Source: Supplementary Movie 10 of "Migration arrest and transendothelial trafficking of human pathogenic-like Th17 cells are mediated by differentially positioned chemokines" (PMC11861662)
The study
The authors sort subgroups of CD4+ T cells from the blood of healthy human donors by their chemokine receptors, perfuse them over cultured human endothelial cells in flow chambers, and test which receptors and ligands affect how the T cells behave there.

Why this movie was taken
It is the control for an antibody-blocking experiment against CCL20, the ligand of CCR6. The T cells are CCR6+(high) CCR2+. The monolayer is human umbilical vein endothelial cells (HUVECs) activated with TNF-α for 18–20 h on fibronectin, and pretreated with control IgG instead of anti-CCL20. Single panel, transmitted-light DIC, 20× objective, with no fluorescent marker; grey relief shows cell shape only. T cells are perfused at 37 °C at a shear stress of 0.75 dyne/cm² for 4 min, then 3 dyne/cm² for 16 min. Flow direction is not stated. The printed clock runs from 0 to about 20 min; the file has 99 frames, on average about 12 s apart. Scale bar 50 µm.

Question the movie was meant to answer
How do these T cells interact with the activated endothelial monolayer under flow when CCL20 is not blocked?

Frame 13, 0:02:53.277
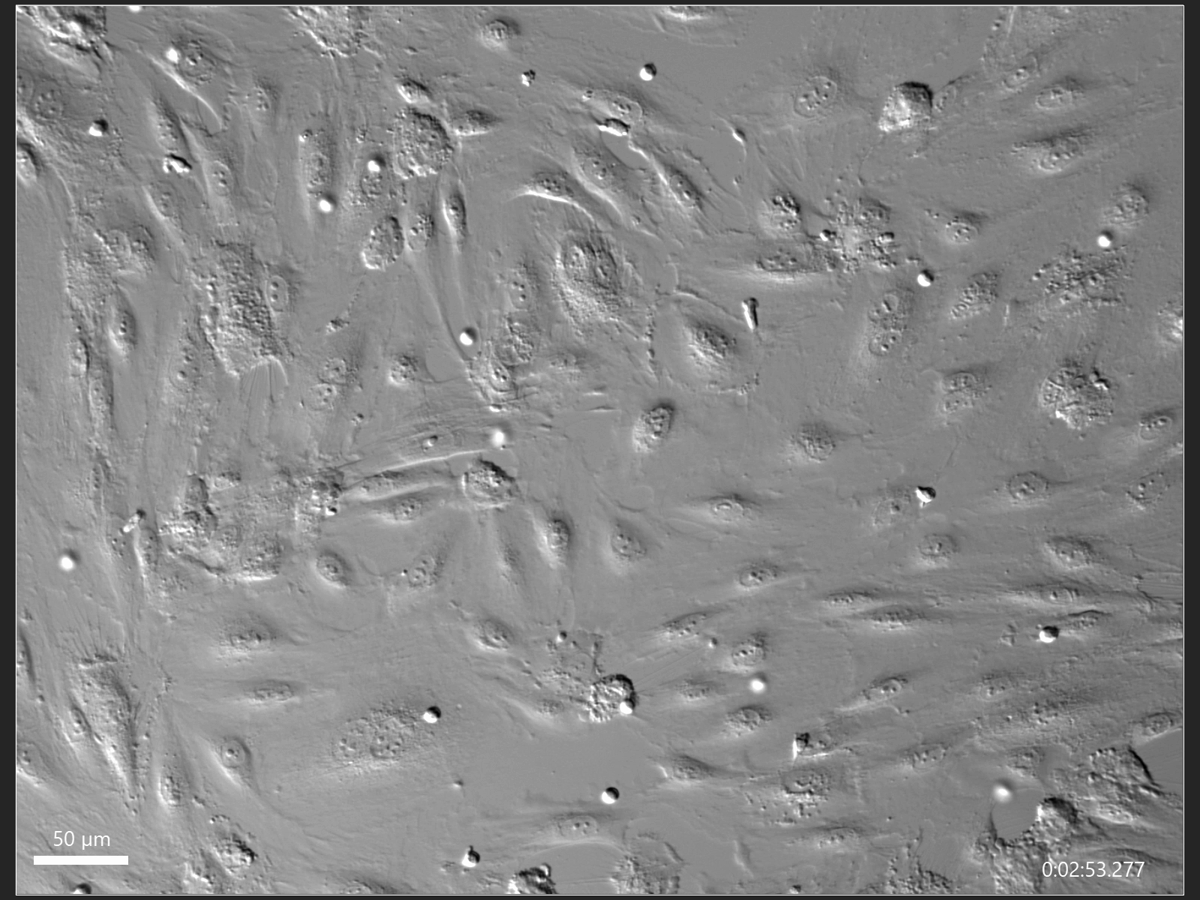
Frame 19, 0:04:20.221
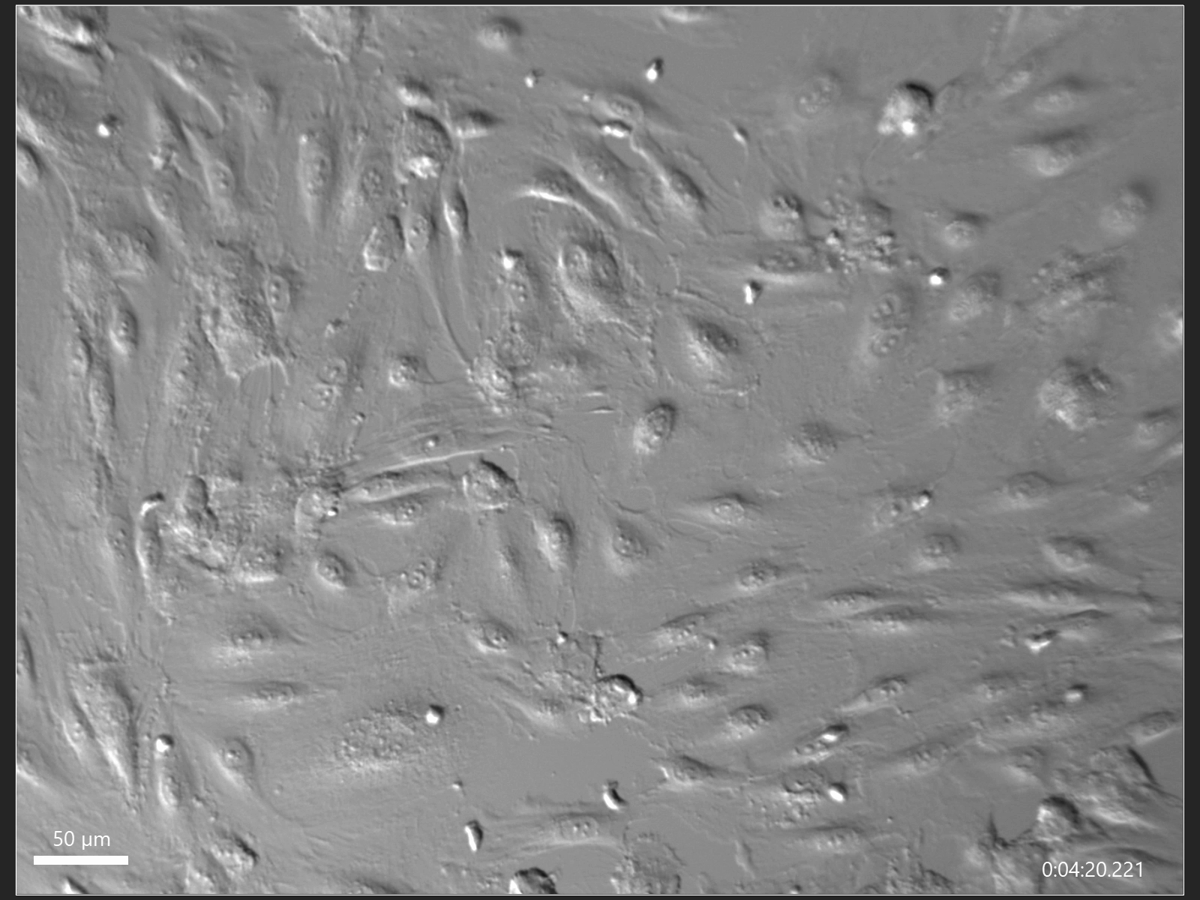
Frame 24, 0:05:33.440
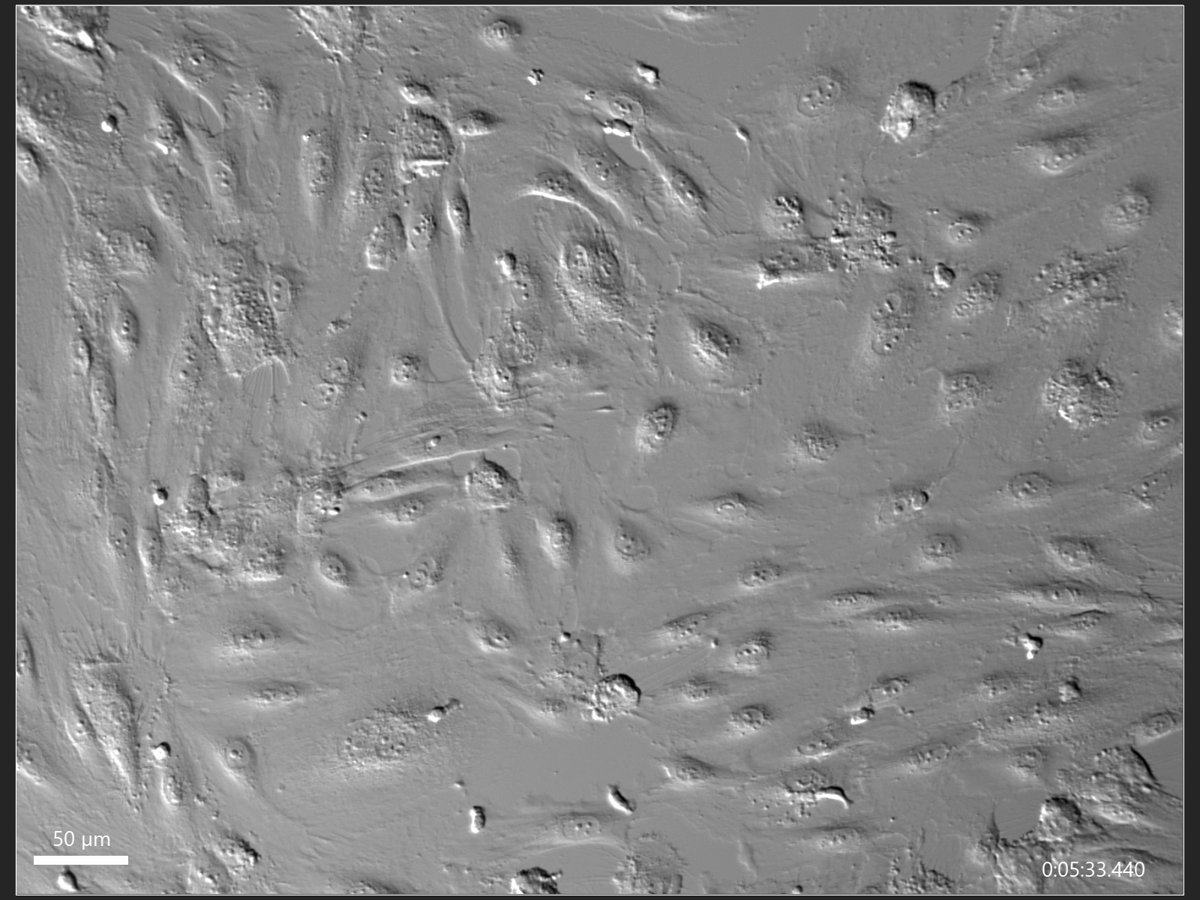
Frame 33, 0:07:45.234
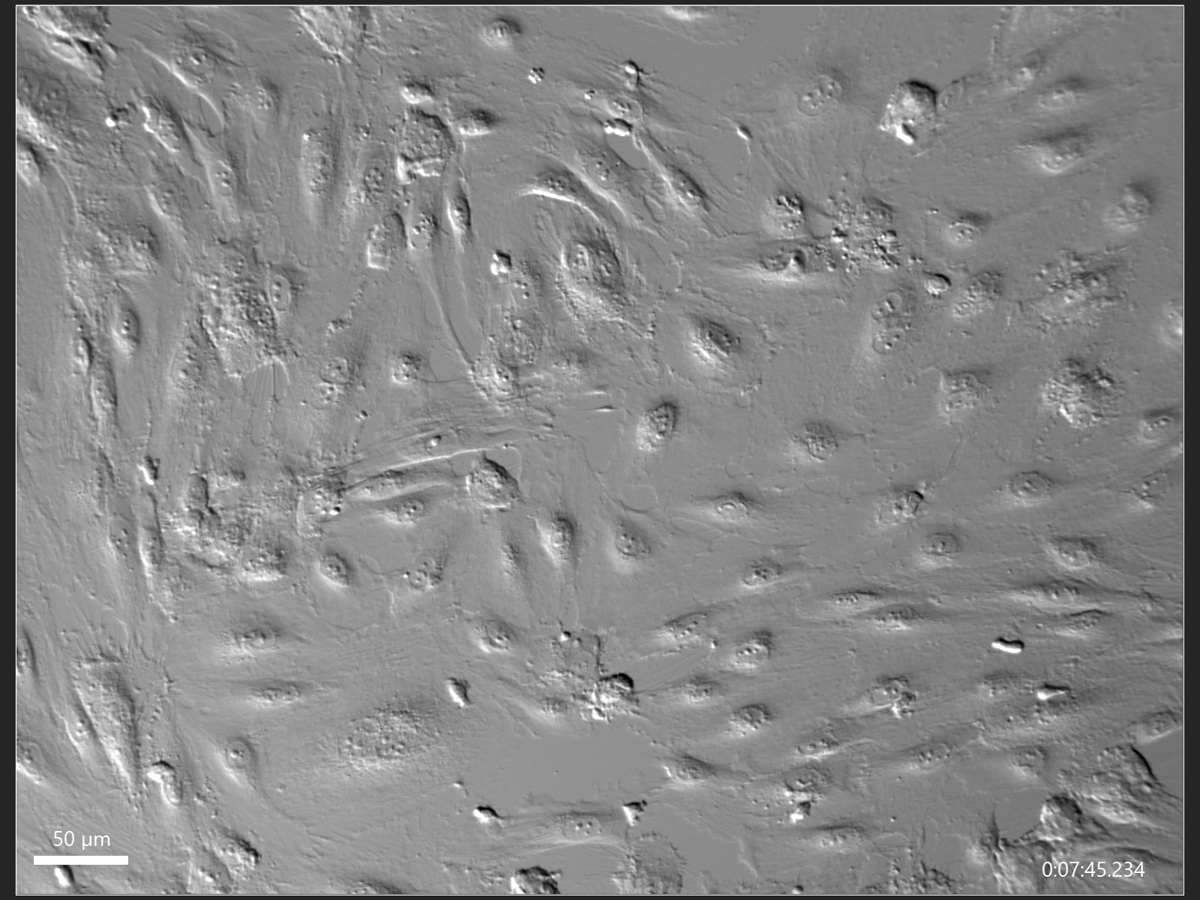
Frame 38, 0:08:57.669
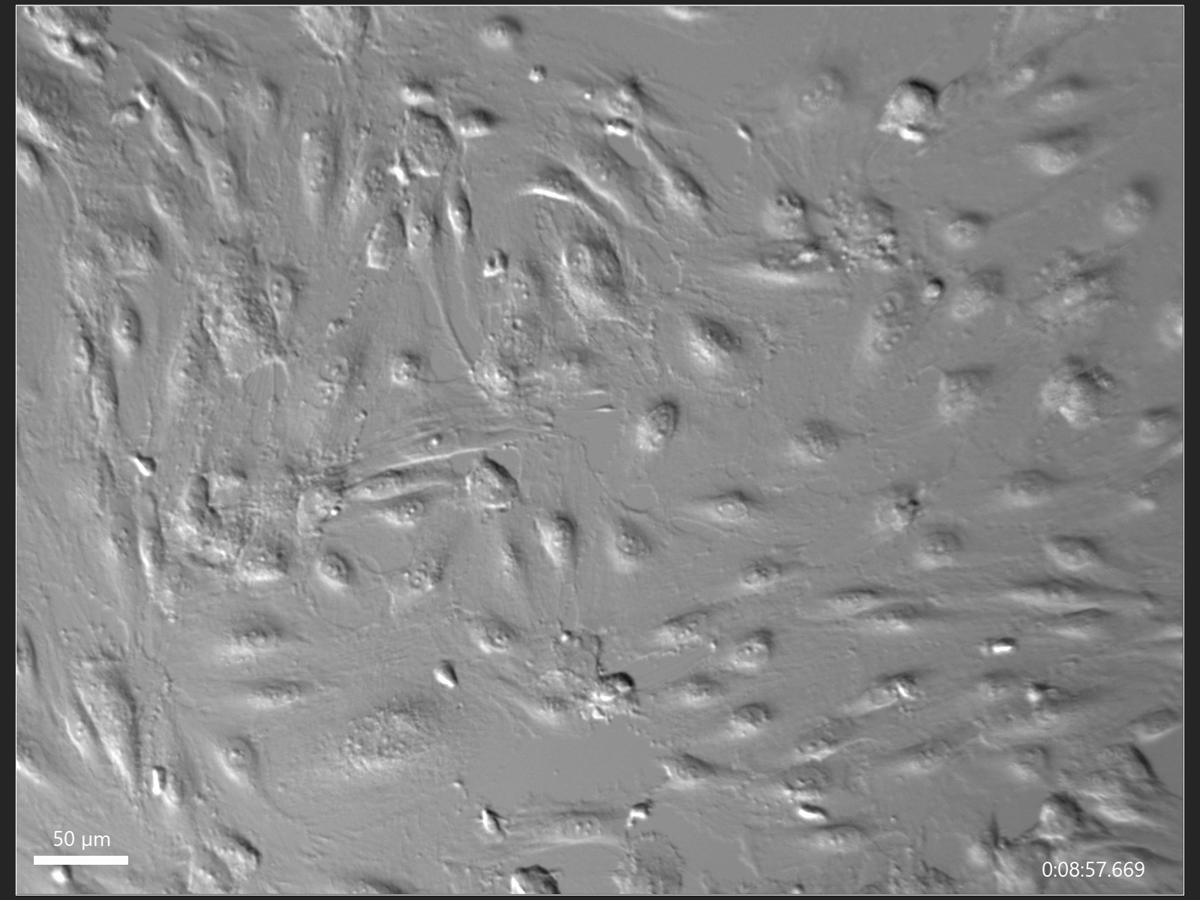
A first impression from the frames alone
What the notes treat as several T cells may be one cell that travels through a granular, probably stressed HUVEC and comes out again. Frames: positions link smoothly from an arrested cell at 1:55, to a rod at 2:39-2:53, a stretched body along the spindle HUVEC at 5:18-7:15, a body over its nucleus at 7:45-9:27, a small bright body at the granular margin at 10:09-12:05, a shape within the granular texture at 12:48-14:00, an upright rod at 14:43-16:52, a ragged body at 17:21-18:48 and a smooth body moving off at 19:54. Its bright relief almost disappears amid the granules at about 13:17-13:45, although focus is soft at 13:17, and then returns. Inference: if this is one cell, it crawls persistently for about 18 min, follows the edge of an endothelial cell, inspects a damaged cell for a few minutes and leaves, so its partial disappearance was not completed diapedesis. Moving over, under or through the granular cell are all possible.

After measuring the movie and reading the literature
One T cell tracked across two endothelial cells
In one movie, one human T cell can be followed without a break for 18 minutes across an elongated endothelial cell and a neighbouring granular one; whether it travelled over or under them cannot be settled from these images.

The main limit comes first: this is one cell in one movie, and depth was never measured. What can be settled is the reader's question of identity.

Shapes noted separately beside, on and beyond a granular endothelial cell are one T cell. A round cell arrests at frame 8, becomes a rod, follows the edge of a spindle-shaped HUVEC, crosses its nuclear region, enters the granular neighbour and leaves on the far side. Tracking links all 78 frames from 8 to 85: 131 µm of path, 97 µm net, 18.2 minutes, no step above 3.8 µm. No second moving cell comes near. A bright body on the granular margin was there in frame 1, before any T cell, so it belongs to the endothelium.

The disappearance needs correcting. Within the granules the cell never vanishes; frame 56 is out of focus, and in frames 57-58 the cell stands clear of background. The larger loss of relief comes about five minutes earlier, over the spindle cell's nucleus, when bright pixels fall from 124 to 23 and the sharp edge becomes a smooth dome.

Did it go beneath there? The evidence is split, and I put it at about even. For: the dome; a neighbour that dims similarly and ends within a HUVEC outline; and retained sharpness in defocused frames, which ranks 5th of 55 bodies at frame 19, then 14th of 19, 18th of 20 and 24th of 31. Against: brightness recovers nearly to its starting value, so the authors' stepwise darkening is not sustained; speed does not drop (7.0, then 9.4 µm/min); the sharpness test is confounded by texture and is nearly neutral at frame 79; and diapedesis is reported not to occur through nuclei (PMC4800500). The reader's conclusion that diapedesis was not completed is therefore untested, not refuted. 'Inspection' of a damaged cell is also untested; the cell does not pause, and no death marker exists.

Long crawls are ordinary: 7 of 16 moving tracks here go 50 µm or more net, and 3 of 3 other movies have at least one. A Movie 5 cell crawls far while staying bright, so staying on top remains a strong rival.

Fig. 4c and the passages read plot and discuss counts, not tracks. Crawling on and beneath endothelium, with nucleus encounters, is known (PMC4800500, PMC5810271). What is left is a single crossing of a granular cell. Reflection or confocal imaging would settle the level.

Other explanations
R1. It stays on top throughout and loses contrast against tall nuclear and granular relief. For: relief returns, speed is unchanged, and 1 Movie 5 cell travels about 100 µm net while staying bright. Against: smooth dome at frames 32-34 and the focus-ratio change. About 38%.

R2. It goes beneath at the spindle cell and returns to the top after the granular cell (reverse transmigration). For: bright sharp shape in frames 61-70. Against: focus ratio at frame 77 still low; the neighbour also regains 36 bright pixels at frames 81-85 while within a HUVEC outline, so brightness does not show level. About 9%.

R3. Several T cells mistaken for one. Against: steps of 3.8 µm or less, no second body. About 3%.

R4. Purposeful inspection of a damaged cell: separate from level and untested. There is no pause (9.4 µm/min in frames 48-62), no death marker, and n = 1.

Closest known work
PMC4800500 (opened), the nearest: mouse CD4+ T cells on and under endothelial layers under flow, by DIC with interference reflection. On top they mostly avoid nuclei; beneath they pass around them; DIC 'dark shadows' mark cells on top. Same: crawl, possible dive, encounter with a nucleus. Different: mouse blasts, independent depth signal, no granular cell.

PMC5810271 (opened): crawling on top, TEM, then flattened and slower crawling beneath, in one continuous sequence. The speed drop is not seen here.

PMC6527389 (opened): CD4+ T cells crawl on TNF-activated HUVECs, at first upstream, then transmigrate. Flow direction is not stated here, so direction was not compared.

PMC8167051 (search summary only, not opened): neutrophils crawling beneath endothelium around focal adhesions.

Left as new: only one event, a T cell crossing a granular HUVEC and leaving. Three topical searches gave no match, which is a limited search.

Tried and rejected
Relief amplitude as a depth readout: clipped near white, with nuclear and granular background of similar size, and the neighbour regains brightness; indicative only.
Focus ratio as a depth readout: suggestive but texture-confounded; no texture-matched set of T cells of known level was available.
Lasting granule displacement as proof of contact from below: not monotonic with distance.
First whole-field tracker gave no output; rerun at half resolution.
Drift of about 4.5 px (2.4 µm) was corrected and cannot make a 97 µm track.
The margin body as a second T cell: present in frame 1.

